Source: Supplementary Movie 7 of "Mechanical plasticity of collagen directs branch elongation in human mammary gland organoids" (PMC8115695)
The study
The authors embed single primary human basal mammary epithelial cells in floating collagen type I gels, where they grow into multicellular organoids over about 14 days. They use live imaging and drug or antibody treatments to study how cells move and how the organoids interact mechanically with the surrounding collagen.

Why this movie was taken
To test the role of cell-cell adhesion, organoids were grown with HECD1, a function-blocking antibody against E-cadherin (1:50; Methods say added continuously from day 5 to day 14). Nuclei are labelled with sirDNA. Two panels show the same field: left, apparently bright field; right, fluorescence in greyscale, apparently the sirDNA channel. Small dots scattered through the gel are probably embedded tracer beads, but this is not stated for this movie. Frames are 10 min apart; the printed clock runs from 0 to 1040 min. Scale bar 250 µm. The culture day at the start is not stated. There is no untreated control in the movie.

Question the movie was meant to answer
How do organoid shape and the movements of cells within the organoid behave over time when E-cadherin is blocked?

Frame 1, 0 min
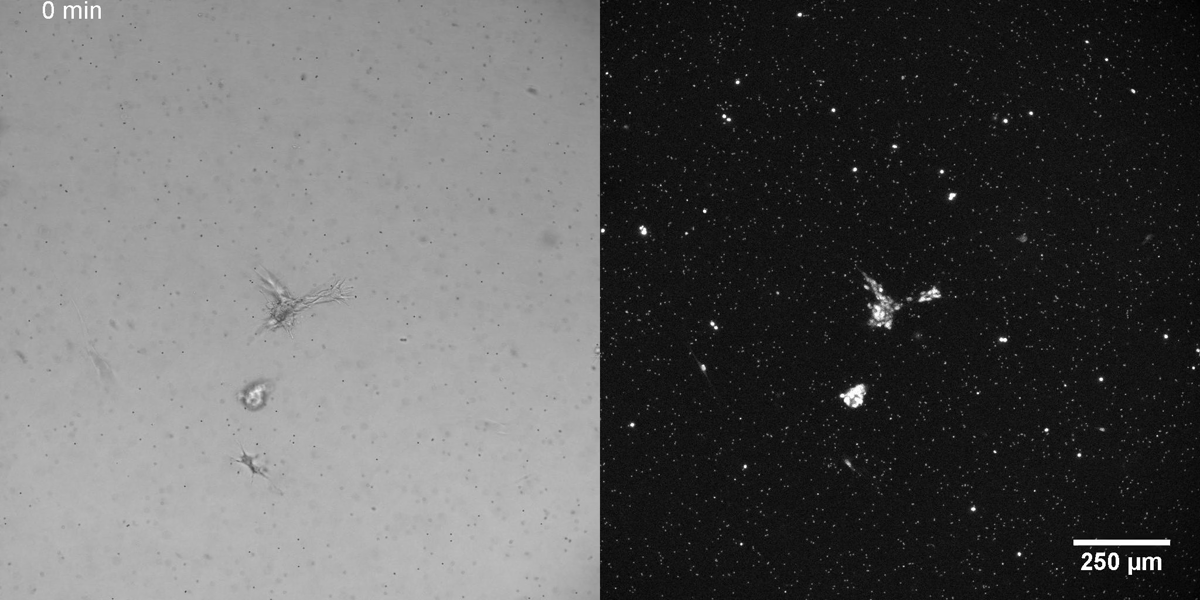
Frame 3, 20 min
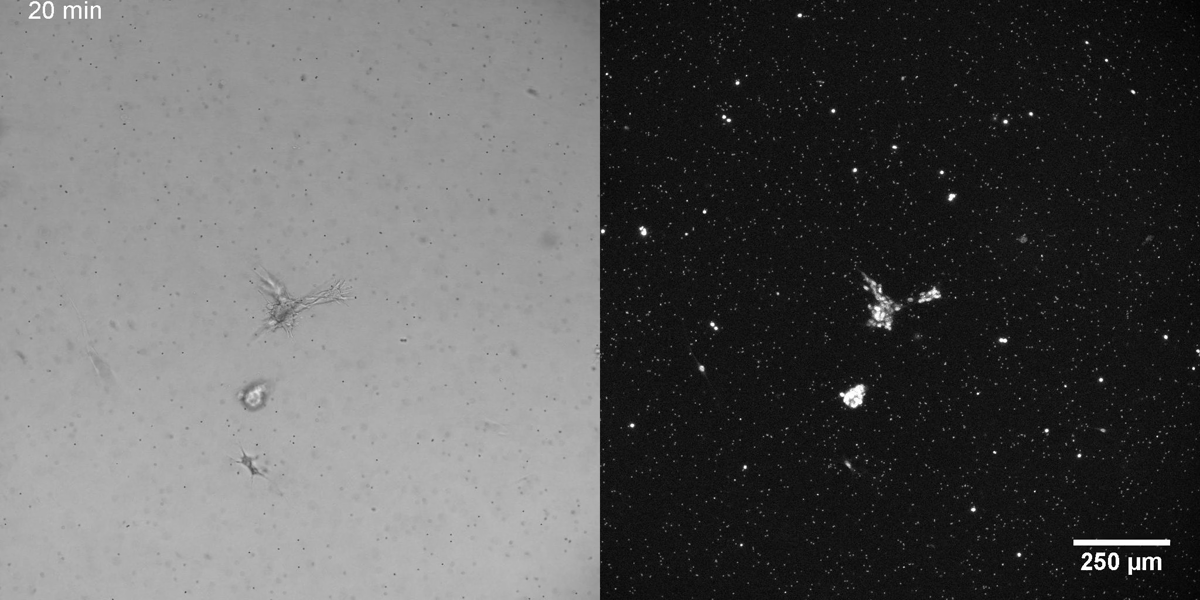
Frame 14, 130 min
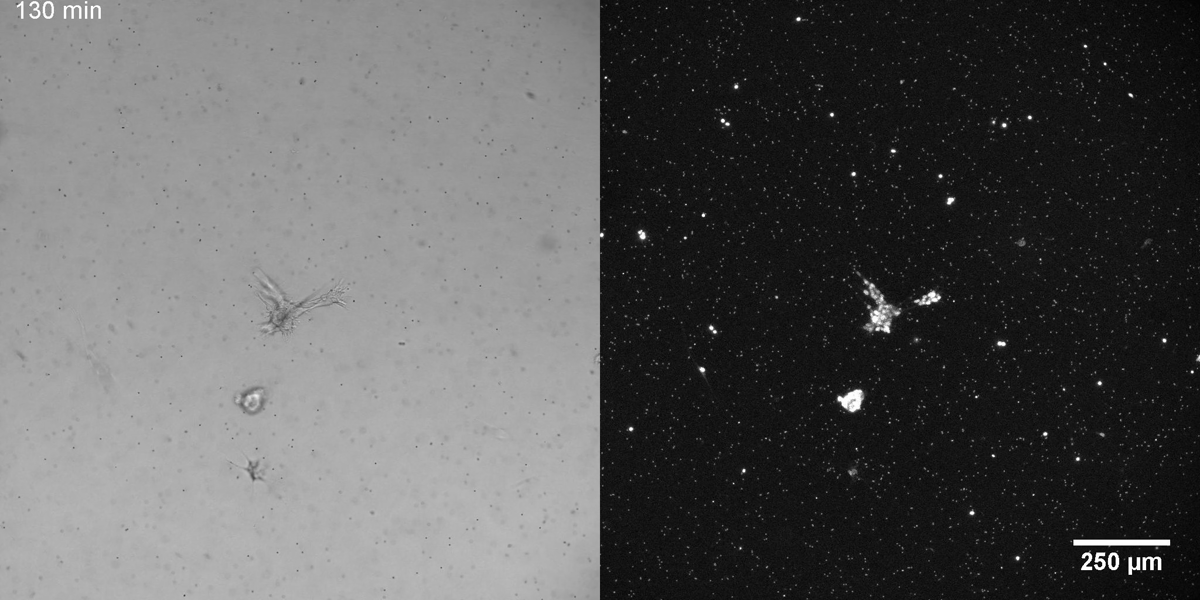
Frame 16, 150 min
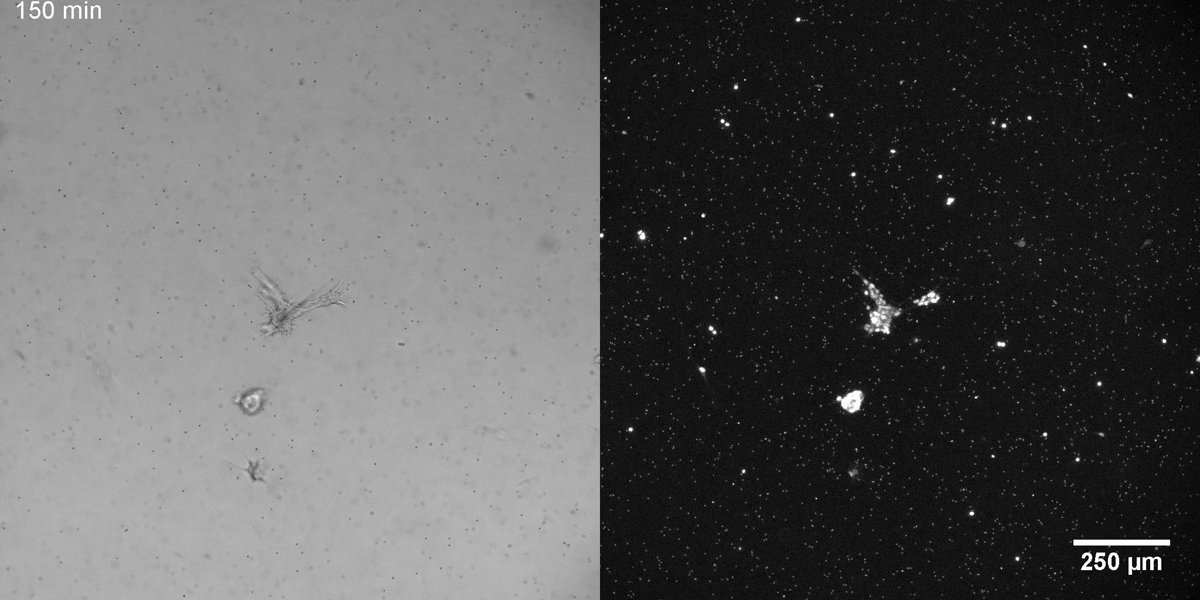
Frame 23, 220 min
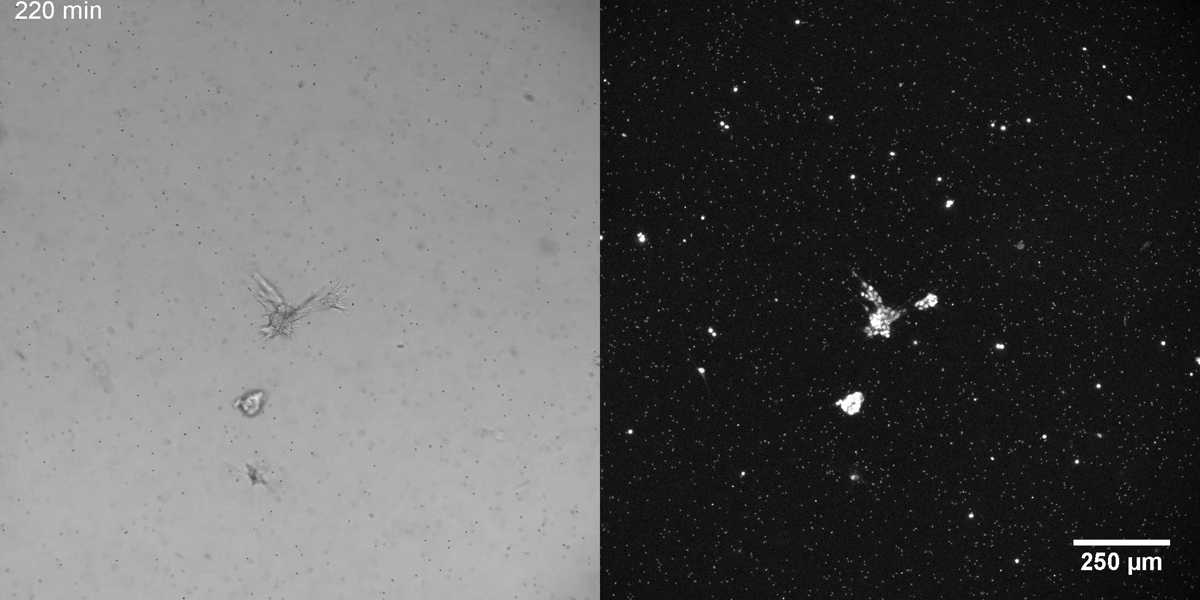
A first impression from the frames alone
Gel contraction persists and speeds up under E-cadherin blocking without the arms shortening. Seen in the frames (measured in the notes): beneath a shared drift, particles converge on the branched organoid by about 2 µm by 430 min, 4 µm by 850 min and 6–7 µm by 1040 min, so the pull is fastest at the end. The two-armed plan is kept and the bridge arm does not shorten. Established knowledge: single cells can pull on collagen through integrins and actomyosin. Inference: the pull may come from many individually anchored cells and new protrusions, with little need for E-cadherin to sum forces. Late acceleration could also reflect gel plasticity or stiffening that lets the same force act farther. Residual junctions or incomplete blocking remain possible, and there is no control here.

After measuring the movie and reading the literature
Organoid still pulls collagen despite E-cadherin-blocking antibody
In the one available movie of a breast organoid given an antibody meant to weaken cell-cell attachment, tracked particles show it still pulling gel inward over hundreds of micrometres, more weakly than reported for untreated organoids, although the authors told reviewers that the long-range pull vanishes.

First, what is missing. There is one HECD1 movie with one branched organoid, no matched control, no proof that the antibody blocked junctions, and no known distance to the gel edge. The cause of what follows is therefore untested.

What is seen is firm. In 1 of 1 organoids, the collagen is drawn towards the branched body throughout 17 h. After removing drift, 1,610 tracked particles give a median inward shift at 80-340 µm of 2.5 µm by 430 min, 4.5 by 850 and 7.1 by 1040. The pull fades to about 3 µm beyond 800 µm and centres on the organoid; a zoom artefact would grow with distance. It is directional, 8.3 µm ahead of the east-north-east arm against 4.9 off-axis, and pulsatile. The compact cluster below shows no pull of its own. The same method shows outward motion after Cytochalasin D in Movie 5. The bridge arm keeps its length; the other fluctuates. The end is fastest, but the rise lies mainly in the last 1-1.5 h, so a lasting acceleration is not established.

The authors use the antibody to argue that tension is collective, and state that it inhibited tension. To a reviewer they wrote that the anisotropic long-range field vanished, with small deformations only near gel edges, listing this movie among the added data. Their answer plots collagen cage width, and the supplementary HECD1 panels show shape, velocity and fibre alignment; I found no HECD1 bead displacement. In this movie the field has not vanished.

It is, however, reduced. The paper's untreated basal structures move beads about 15 µm in 12 h and luminal spheres about 3.5 µm; here the first 12 h give 3.8 µm. Movie 1 also contracts more in most windows. 'Vanished' may have meant 'much smaller', or this may be one of their edge cases.

Why any pull remains is open. Weakened rather than abolished coupling is my leading account: the group later needed 15-24 h at twice the antibody concentration to stop migration (PMC10903482), P-cadherin appears in 25 of 32 branches, and cell flow in two arms is slower than Movie 1 but about as coherent, with coarser pixels. The first reader's idea of separate cells summing their pull is weakened by synchronous pulses and by the paper's finding that single cells make no such field. That E-cadherin is dispensable stays possible, at 0.28. Matched isotype gels, verified blocking, edge distance and a final relaxation would decide.

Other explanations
1. Drift, rotation, focus or magnification artefact: about 0.03. A zoom grows with radius; this signal falls with radius and survives removal of uniform contraction.
2. Whole-gel shrinkage from organoids outside the field: real contributor (about 3 µm remains far away; full-field areal strain -1.3%), about 0.05 as the main cause, since it does not make a peak at this organoid.
3. Authors' gel-edge account (small deformations near the compliant edge): no edge is visible in the field, but it may lie outside or above or below. It could enlarge displacement without removing the need for force; about 0.2 as a contributor. If so, this movie could be one of the edge cases that they mention.
4. The authors' 'vanished' as a relative statement: strongly reduced rather than zero. 3.8 µm in 12 h is close to the luminal spheres in Fig. S1h (about 3.5 µm), which they call without resolvable deformation; their metric and distance range differ from mine. About 0.4. An oriented field of 7 µm at 17 h is still not absence.
5. Terminal speed-up is an ordinary pulse: about 0.5.
6. Independent single cells summing their pulls, the first reader's mechanism: untested, weakened by the paper's report that a single basal cell makes no long-range field in 21 h (Fig. S3a) and by synchronous pulses.
7. Gel softening, plasticity or stiffening: not testable without a relaxation.

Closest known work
NEAREST: PMC8115695 (source, opened): same system and the untreated long-range, anisotropic, pulsatile pull; says HECD1 inhibits tension. Left as new: measured persistence, at reduced size, of that field in its own HECD1 movie.
PMC10903482 (opened): same group, HECD1 1:25; migration and tip extension stop by 15-24 h. No gel deformation under HECD1 in the passages read.
PMC6707221 (opened): E-cadherin loss raises actomyosin contractility in mouse mammary cells; genetic loss, no gel displacement in the passages read.
PMC7192581, PMC11078555 (not opened; abstract openings): tumour spheroids contract collagen, so multicellular matrix pull as such is known.
PMC4582177 (not opened; abstract opening): contractility of branched basal organoids in floating gels.

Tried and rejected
Four drift references: near-field pull survives all. Breathing proportional to radius: survives. Own pull by compact cluster: none. Trimming last frames: late speed-up shrinks. Movie 2 dark-particle tracking: 23 full tracks, implausible bins, discarded; Fig. S1k itself shows clear tracks after Y-27632, so this is a failed test, not evidence. Comparison with Movie 1: areal strain in an 833-µm box -3.3% under HECD1 against -5.5% at 1040 min; HECD1 190-min windows -0.4 to -0.6%, last -1.3%; control -2.3, -2.1, -1.7, 0, -0.6, -1.7, -1.0. HECD1 is thus weaker in most windows; control settling and track loss forbid a ratio. Optical flow: a known 1-px shift was recovered; compact cluster values were unstable and not used.

